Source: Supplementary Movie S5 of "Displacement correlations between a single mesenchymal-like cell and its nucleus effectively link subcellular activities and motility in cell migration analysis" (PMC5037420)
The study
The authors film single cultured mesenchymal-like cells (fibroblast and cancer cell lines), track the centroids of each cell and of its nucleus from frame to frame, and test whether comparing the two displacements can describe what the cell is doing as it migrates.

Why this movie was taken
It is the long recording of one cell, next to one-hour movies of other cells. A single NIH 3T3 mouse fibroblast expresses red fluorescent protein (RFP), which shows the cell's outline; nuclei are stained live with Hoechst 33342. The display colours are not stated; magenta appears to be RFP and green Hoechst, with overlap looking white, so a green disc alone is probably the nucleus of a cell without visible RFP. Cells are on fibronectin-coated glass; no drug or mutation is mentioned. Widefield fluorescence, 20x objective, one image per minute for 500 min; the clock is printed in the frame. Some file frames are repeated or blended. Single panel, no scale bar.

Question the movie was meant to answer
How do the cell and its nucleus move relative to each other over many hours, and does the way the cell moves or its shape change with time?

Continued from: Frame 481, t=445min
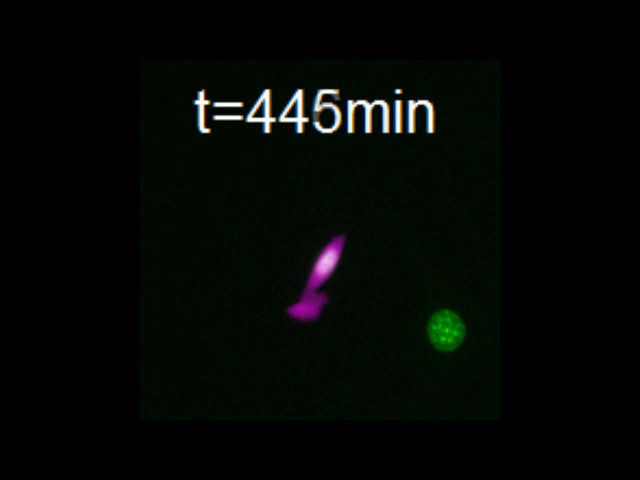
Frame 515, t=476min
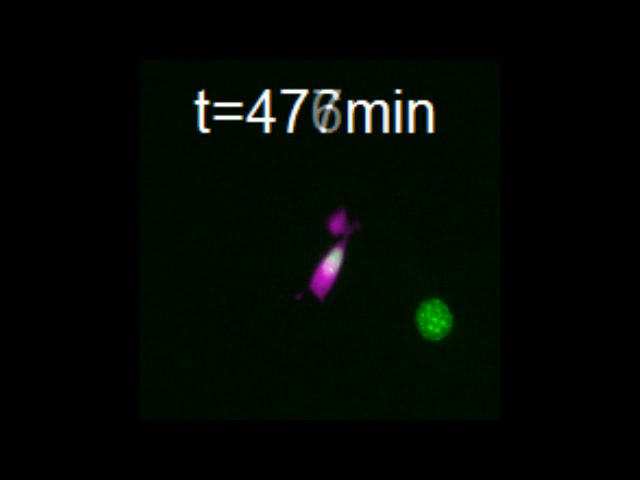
The fibroblast fails to follow its broad lobe: protrusion switches between its two ends, so the last note's renewed reversal was premature. At 450 min the neck to the lobe has filled, suggesting cytoplasmic inflow. By 455 the lobe has shrunk to a strand while a dim bulb appears at the opposite end. That bulb thins by 460 and withdraws by 466, as a new bulb-tipped arm extends from the lobe end. At 471 neither end protrudes far, then by 476 the opposite end sends out a bulb and a thin side branch. This fits the alternation idea better than the preceding half hour did; the ends may compete for actin machinery, or weak adhesions may give way under contraction.

The nucleus follows the lobe for about a quarter of its length until 450 min, as its neck fills, then wanders by no more than that until 471. It then moves about a quarter of its length toward the new bulb, as the lobe end retracts. A background speck stays in place, so these small reversals belong to the cell; forward pulling or rear contraction could drive them. An isolated bead near the retracting end may be a drained arm's remnant.

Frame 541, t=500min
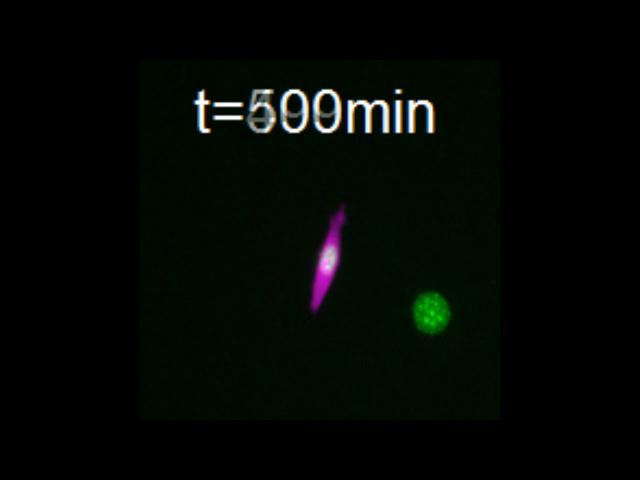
The fibroblast keeps trading protrusion between its two ends without travelling, so the recording closes with an elongated cell that has no lasting front. By 480 min the branched end has shifted its bulb to the side branch. That end then collapses to a point by 485, as a splayed lobe grows at the opposite end. The lobe's neck fills by 488, but its outline breaks into fingers that thin to strands by 492 and are gone by 500, so cytoplasmic inflow does not secure an arm. The first end regrows by 492, before the lobe's strands withdraw, so for a few minutes both ends are extended. The opposition between the ends is therefore loose: competition for actin machinery would fit, but so would two ends that protrude independently over weak adhesions.

The nucleus shifts about a fifth of its length toward the lobe by 488, then returns as the other arm regrows. The neighbour's nucleus creeps steadily without reversing, so drift cannot explain this; opposing pulls could.

Compared with its broad, polarised early travel, the late cell is slender, with about a third less visible spread area than at 146 min, and it protrudes often for little transport. Weaker adhesion or accumulated light damage might explain this change, but neither is tested.

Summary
The fibroblast couples protrusion, adhesion, contraction and nuclear transport, but only intermittently. Compact and nearly still at 0–10 min, it extended diverging arms by 66 min while its nucleus, at first slow, caught up. By 101 min it was stretched across its path. One arm had become a tail by 146 min, and until about 187 min rear withdrawal and nuclear advance were largely coordinated, with one abrupt tail release at about 151–154 min that left a cell fragment on the substrate. From 212 to 334 min competing arms reshaped the cell with little nuclear transport. A run toward the former rear at 347–384 min then gave way to protrusion at both ends of a spindle until 500 min. The likely machinery is actin outgrowth, integrin grip and myosin contraction, none of it labelled.

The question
Answered for this one cell. The nucleus ended its outward travel about 5.6 nuclear lengths from its start by about 226 min, then came back about 3.2 lengths by 402 min. The return is real: the fragment left by the tail shifted by no more than a quarter of a nuclear length between 160 and 370 min, and not in the return direction. A fainter background speck stayed fixed at other times.

Cell and nucleus keep no fixed relation. Up to about 215 min, and again at 334–384 min, the displacements of the cell and nuclear centroids over ten minutes are closely matched in direction (correlation above 0.9), and the nucleus moves about 0.7–1.3 times as far as the cell. At 215–334 min and after 384 min the match is looser (about 0.6–0.8). By 445–500 min the nucleus moves only about 0.4 times as far, because short-lived arms swing the cell's centre while the nucleus stays near its place. Most nuclear travel falls in two runs, 146–187 and 347–384 min, at roughly 3.5 nuclear lengths per hour, against about 0.2 at 212–274 min.

Shape changes too: the cell goes from about 1.2 times longer than wide to about 3.6 times, and its visible area falls by about a third from 146 min. One cell cannot show how general this is.

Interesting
Tail and nucleus accelerated in the same minute, near 151 min, and RFP residue stayed at the old tip. Rear tearing could have freed the nucleus, or contraction or frontal pulling could have acted on both. I am confident of the coincidence and residue, but it is one event at one-minute sampling. Filming every few seconds, cutting the tail by laser, or blocking LINC complexes with dominant-negative KASH would separate these.

Arms drain to threads or beads, and some refill (384–398 min). Tip adhesions may outlast cytoplasmic supply, keeping abandoned arms reusable. I am confident of the thinning and moderately so of refilling, since a new arm could follow the old path. Membrane and paxillin reporters with TIRF would test it.

After about 384 min protrusion seemed to trade between the ends, but the reach of the two ends is only weakly opposed, and not clearly more than chance. Competition for actin regulators, or independent ends with weak adhesion, perhaps through light damage, both remain possible. Rac activity imaging, and starting cells at different light doses, would help.

A bright RFP patch at 129–130 min, and a ring closing to a disc at 170–172 min, flared in the front half. They may be circular dorsal ruffles, known in NIH 3T3 cells [PMC4289068], or passing fluorescent particles. I am unsure; an actin reporter with fast imaging would decide.

